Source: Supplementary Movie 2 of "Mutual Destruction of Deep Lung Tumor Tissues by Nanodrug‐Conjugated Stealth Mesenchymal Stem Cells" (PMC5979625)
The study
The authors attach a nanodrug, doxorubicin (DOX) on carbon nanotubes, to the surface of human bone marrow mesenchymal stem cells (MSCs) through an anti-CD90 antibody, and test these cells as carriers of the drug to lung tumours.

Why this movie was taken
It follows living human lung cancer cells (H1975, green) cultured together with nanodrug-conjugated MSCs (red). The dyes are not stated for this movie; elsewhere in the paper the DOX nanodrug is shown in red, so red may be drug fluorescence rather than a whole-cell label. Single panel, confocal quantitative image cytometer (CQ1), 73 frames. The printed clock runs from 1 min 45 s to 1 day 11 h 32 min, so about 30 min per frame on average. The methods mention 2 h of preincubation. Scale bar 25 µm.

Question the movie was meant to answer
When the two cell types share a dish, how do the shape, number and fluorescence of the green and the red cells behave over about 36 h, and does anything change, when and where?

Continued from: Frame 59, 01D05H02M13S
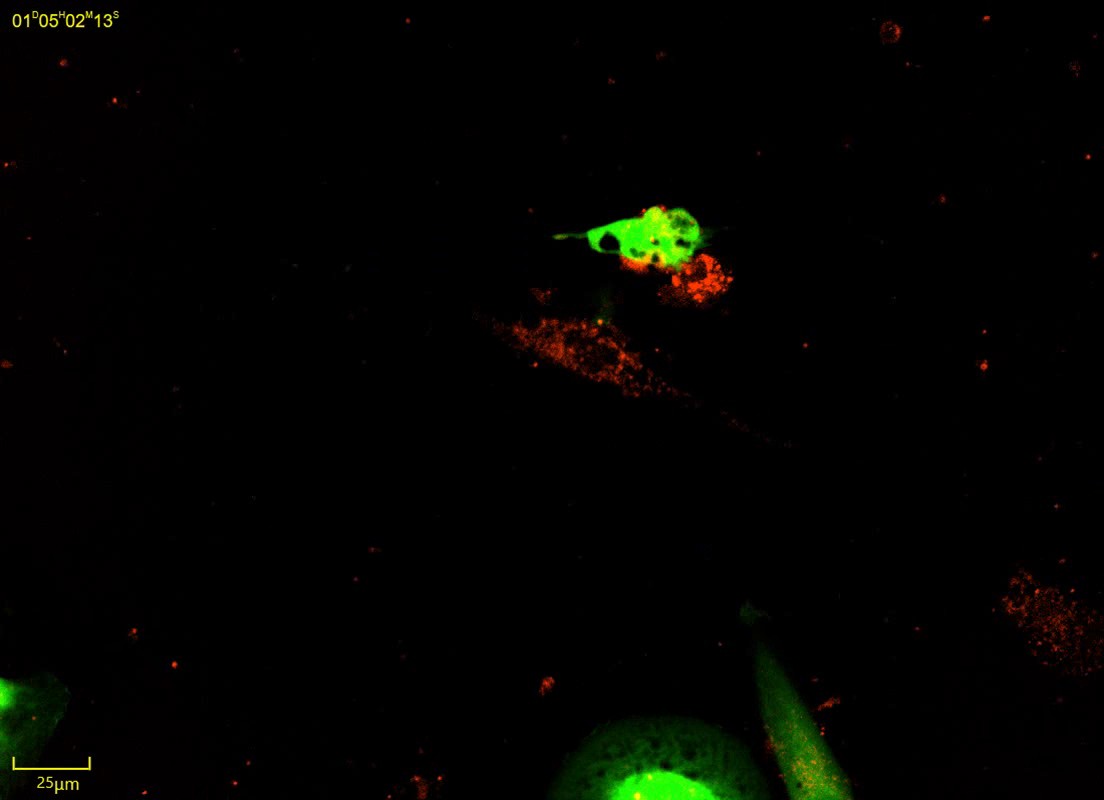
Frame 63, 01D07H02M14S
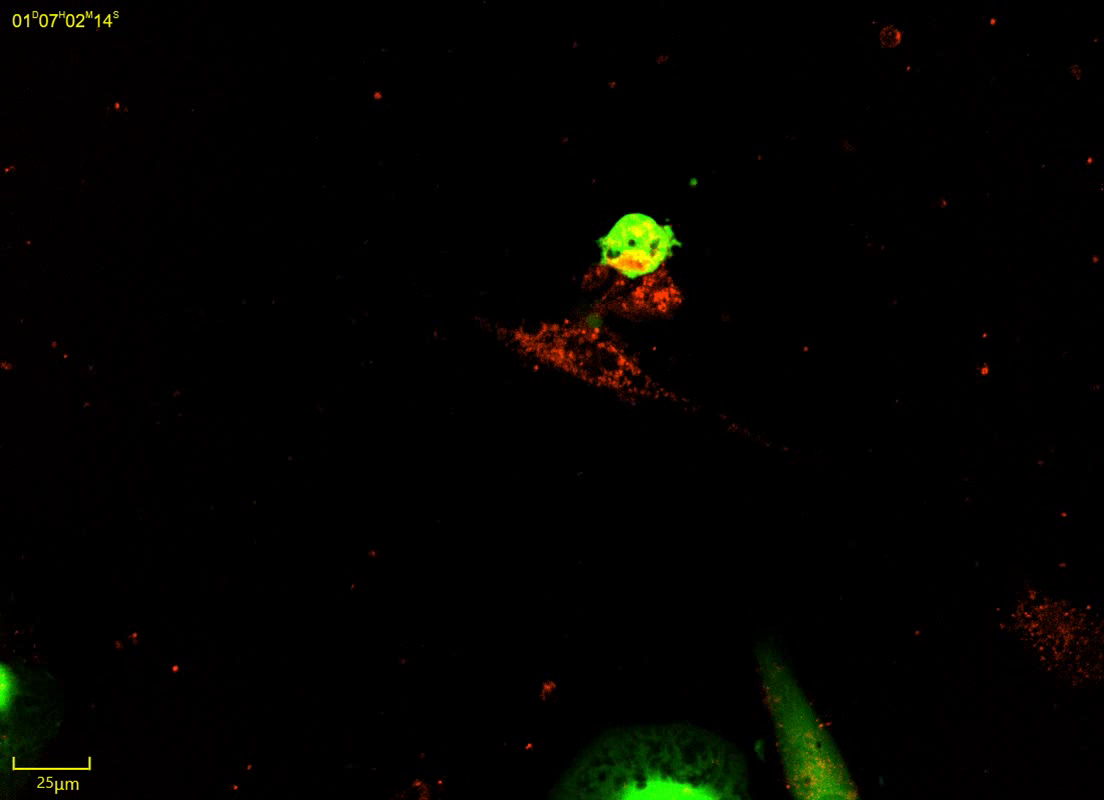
The upper H1975 cell completes its contraction, pulling in its remaining process and rounding to about 20-24 µm by 06H02, then hardly changing. The large vacuole, still visible at 05H32, is gone half an hour later, probably collapsed, expelled or rotated out of focus. Small blebs stud the margin, thin fibre remnants stay behind and label is retained. Together these support apoptotic-type detachment with an intact membrane, although no caspase marker is shown.

The drug-bright patch along the cell's lower margin persists at 05H32 as a thin band and by 07H02 has become a crescent about 16 by 7 µm. Its persistence through the contraction and its size suggest the embedded carrier nucleus travelling with the cell; drug in the tumour nucleus or gathered vesicles remain alternatives.

The ringed cluster shifts back about 12 µm, mostly by 05H32, as if a tether had slackened, and spreads into a broader body. A 4-5 µm labelled sphere, probably a bleb, condenses beside the lower cell's static, drug-filled remains, then dims. The bottom tumour cells keep their label, but the spindle's tip withdraws and its neighbour's apron looks more foamy, perhaps early stress.

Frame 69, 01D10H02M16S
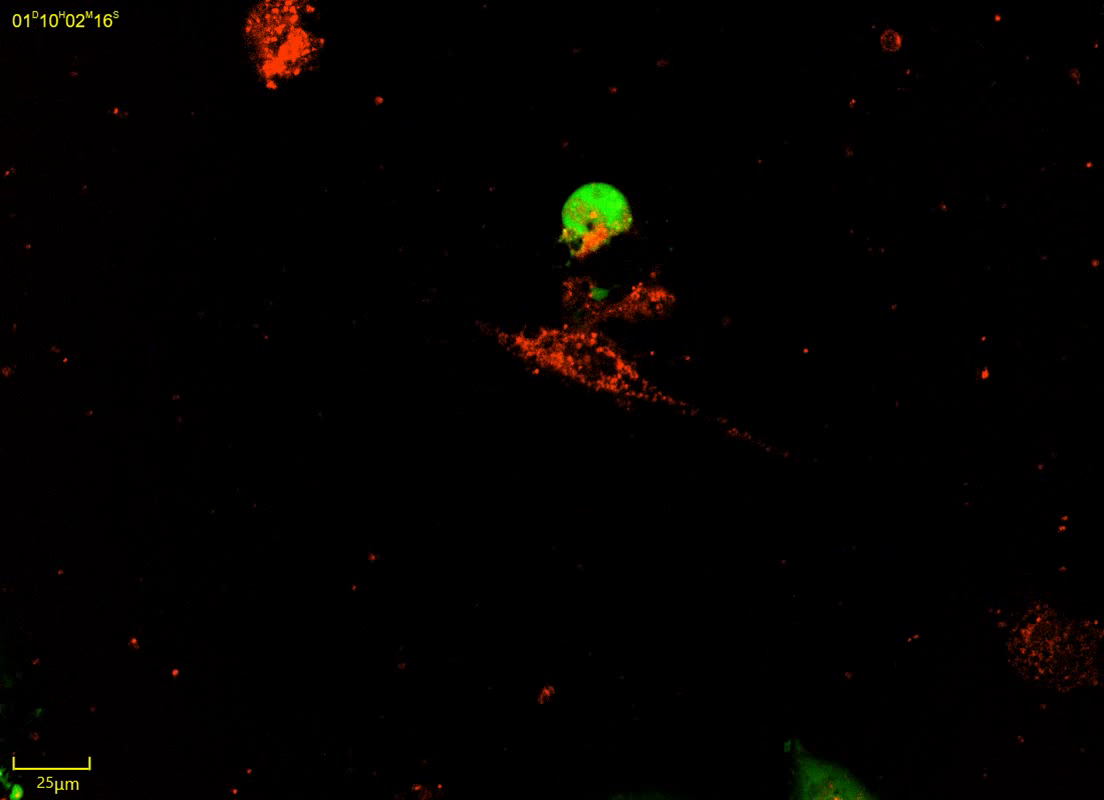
The upper H1975 cell progresses from blebbing to ballooning and detachment, as expected late in apoptosis. It changes little until 08H32, then pushes out a smooth dome by 09H02, which fits membrane separating from a failing cortex with water influx. By 10H02 it has shifted about 16 µm off the ringed carrier cluster as a sphere roughly 22 µm wide, leaving a 5 µm labelled fragment derived from a basal bleb. Retained label still argues against major rupture.

The drug-positive crescent keeps its size until 09H32, then travels with the detaching cell, becoming smaller and more granular. This disfavours a carrier simply lying beneath and supports an engulfed or tightly bound drug-filled body, now perhaps breaking down; drug in the tumour nucleus cannot be excluded.

My view that injury was not field-wide weakens: the bottom spindle abruptly retracts at 09H32 and its neighbour dims and largely leaves view, though migration could contribute. The corner cell is reduced to small fragments. A densely drug-loaded body about 25 µm wide enters abruptly, possibly a rounded, drifting MSC. The lower cell's drug-filled remains stay static.

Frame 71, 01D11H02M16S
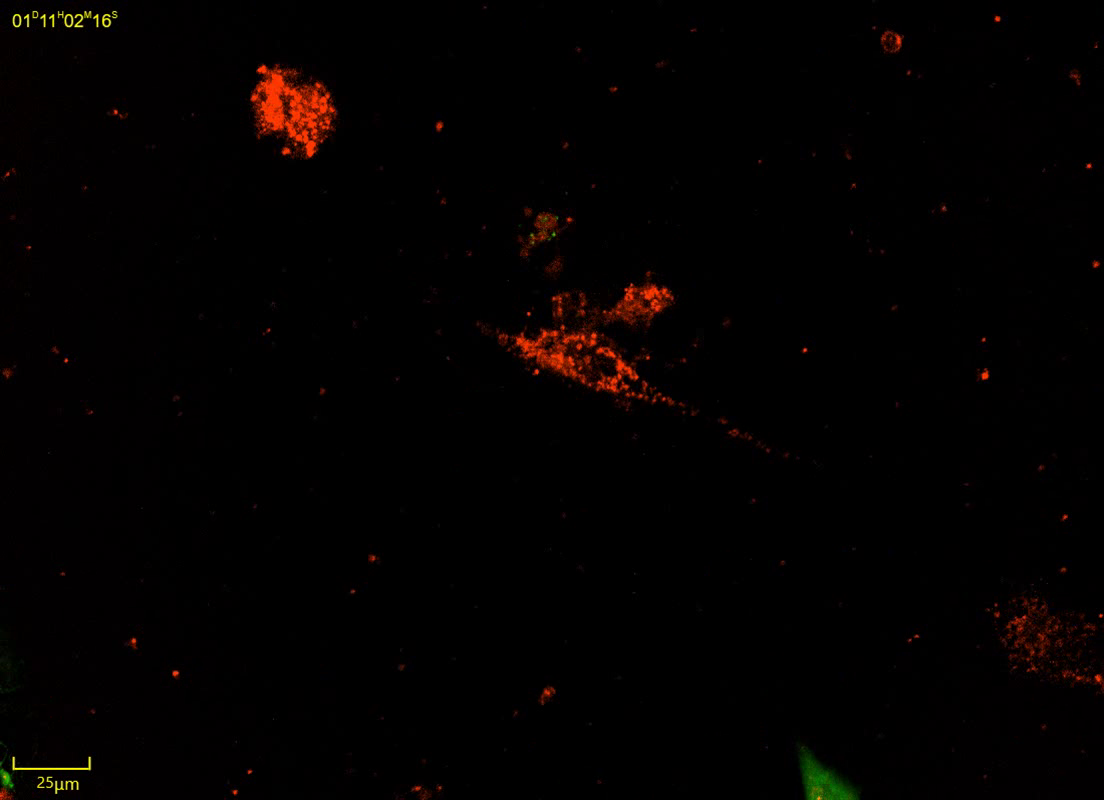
The upper H1975 cell is lost between 10H32 and 11H02, leaving neither central tumour cell intact. Half an hour earlier it was still a bright, balloon-like sphere that had shifted only about 5 µm. Now a faint, drug-positive remnant about 10 µm wide, dotted with tumour-label specks, lies some 18 µm from its former centre. Terminal membrane rupture could release the label, but most of the drug crescent vanished too, whereas the lower cell kept its drug footprint after leaking. This slightly favours the cell floating off and leaving fragments. The nearby labelled fragment disappears in the same half hour, fitting either a shared disturbance or coincident leakage.

The densely drug-loaded body moves fully into view, roughly 28 µm wide, its dark cleft changing orientation. Rolling or drifting of a rounded, poorly attached MSC is likelier than crawling.

The ringed cluster and lower cell's remains barely move. The bottom tumour cell keeps its label but narrows further, so loss still varies between cells; drug causation remains unproven.

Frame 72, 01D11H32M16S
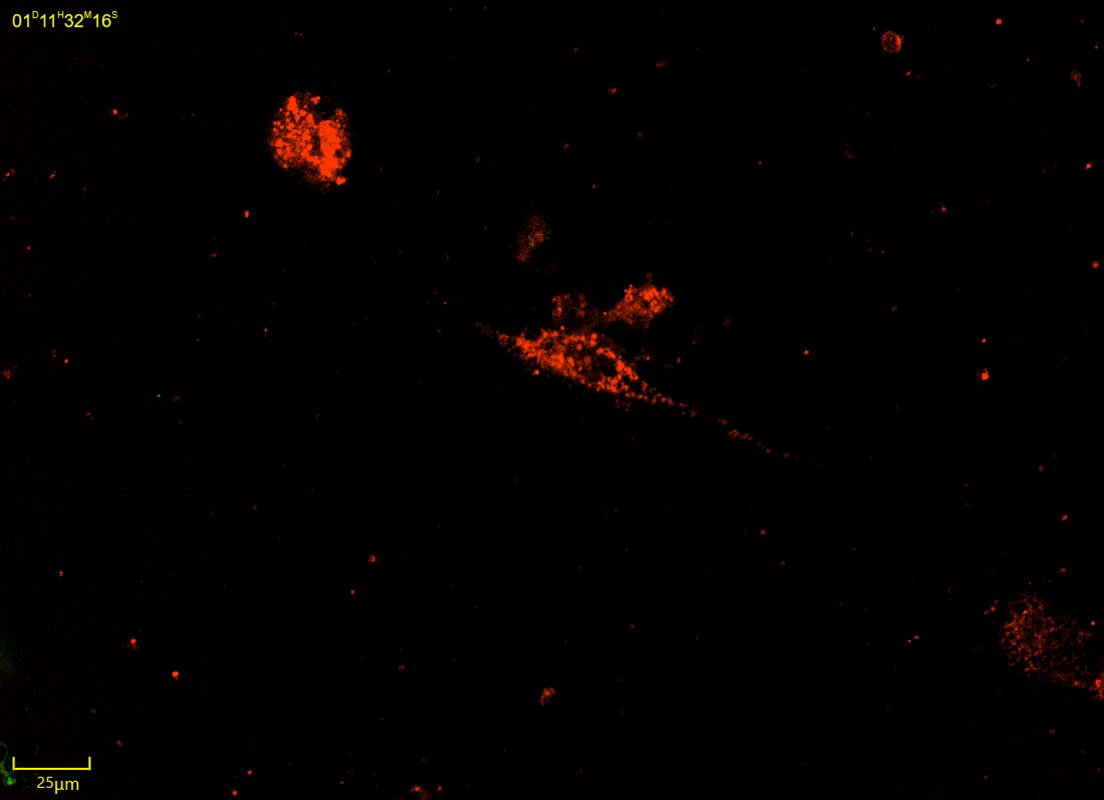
The field loses its last sizeable labelled H1975 body: the cell at the bottom edge, about 20 µm wide half an hour ago, has gone, leaving only small label remnants in the corner. Retraction out of view or detachment fits better than lysis in place, because no drug-filled footprint remains like the lower cell's.

The upper cell's remnant shifts about 4 µm and loses most of its tumour-label specks while keeping a faint drug signal, as expected of dispersing debris. The densely loaded body moves roughly 11 µm and its cleft turns again, supporting a rolling, poorly attached MSC.

The lower cell's drug-filled remains and the ringed cluster stay fixed. Such prolonged stillness weakens the idea of a living MSC beneath the remains; persistent drug signal therefore does not prove carrier survival.

Overall, tumour cells stayed motile for about a day, then failed one after another. In the study's companion recording with drug-free MSCs, most H1975 cells were still labelled and spread at this time, which favours delayed doxorubicin toxicity over general culture failure. That recording was made at lower magnification and also contains a contracting, fragmenting cell, so light dose and spontaneous death are not fully excluded.

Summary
MSCs crawl, extend processes and can home to tumours. Here they carry doxorubicin, which typically poisons topoisomerase II in nuclei over hours to days. Drug signal in nucleus-like bodies and surrounding puncta suggests that the carriers had internalised some drug by 00H01.

For about a day the H1975 cells stayed adherent, stretching into spindles and shifting vacuoles despite carrier contacts, while drug-positive puncta slowly gathered on or in them. One MSC, almost static for 12 h, reached toward the upper tumour cell from 12H32 and followed it; by about 01D00H its nucleus lay within that cell's outline and by 01D01H02 excluded the tumour label. The small rounded tumour cell collapsed at about the same time.

The lower spindle abruptly lost label at 01D02H32, probably through membrane rupture, leaving a drug-positive footprint. The upper cell contracted at 01D05H02, blebbed, ballooned by 01D09H02 and was lost by 01D11H02. Cells at the field's edge retracted or left view from 01D09H32. Drug-bearing bodies remained, some immobile and one apparently rolling, so they need not be living carriers.

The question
The movie answers this partly. It clearly shows tumour cells going from flat or spindle-shaped (00H01, 15H32) to collapsed, rounded or lost, mainly after 01D02H, and close to carrier material. The legend speaks of mutual apoptosis within 3-10 h, but no spread tumour cell collapsed in that window here. I saw no division, and no sizeable labelled tumour cell remained at 01D11H32, although cells crossing the field's edge make counts unreliable. The upper cell's total label about doubled between 06H31 and 01D02H32.

Drug-positive material moved, clustered and persisted, and free puncta became more common late. Carrier number and survival are unclear. In the companion recording with drug-free MSCs, H1975 cells also became spindle-shaped, divided, and mostly survived 36 h, so elongation is no sign of drug and wholesale loss is not the default. Yet one spread cell there contracted at about 27 h and fragmented, and the lower magnification means a different light dose. Drug causation is therefore favoured but unproven, with only two central spindle cells followed here.

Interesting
First, the two spindle cells failed differently: one lost label in place, while the other contracted and blebbed with its label retained. This could reflect different drug doses or death pathways. I am confident of the difference, less so of the mechanism. Caspase-3/7 reporters, a membrane-impermeant dye and caspase inhibitors would test it.

Second, a drug-filled nucleus crossed the upper cell's margin, turned roughly 120° in 1.5 h (01D00H-01D01H32), and came to exclude over nine-tenths of the surrounding tumour label, whereas an earlier body crossing at 11H02 dimmed none. Engulfment or a deep pocket is now likelier than crawling across, with moderate confidence; a drug-bright body then probably stayed with the tumour cell through its contraction. This could deliver a whole carrier's load at once. Membrane labels with z-stacks would decide; ROCK inhibition, which blocks entosis (PMC9816111), would test that route.

Third, the lower cell gained drug signal long before it died: puncta rose from some 15-20 to about 50-60 and mean signal about fourfold over the first day, then roughly threefold more in its remains. Gradual uptake fits the first rise; unmasking or binding of shed nanodrug could explain the second. In the study's other nanodrug recording, a tumour cell likewise contained many drug-positive puncta before it blebbed. A related nanotube-doxorubicin conjugate enters lung cancer cells mainly by caveolar endocytosis and reaches their nuclei (PMC9835376), yet no tumour nucleus visibly filled here. Adding nanodrug to killed H1975 cells, and tracking nanotubes and doxorubicin separately, would distinguish these.

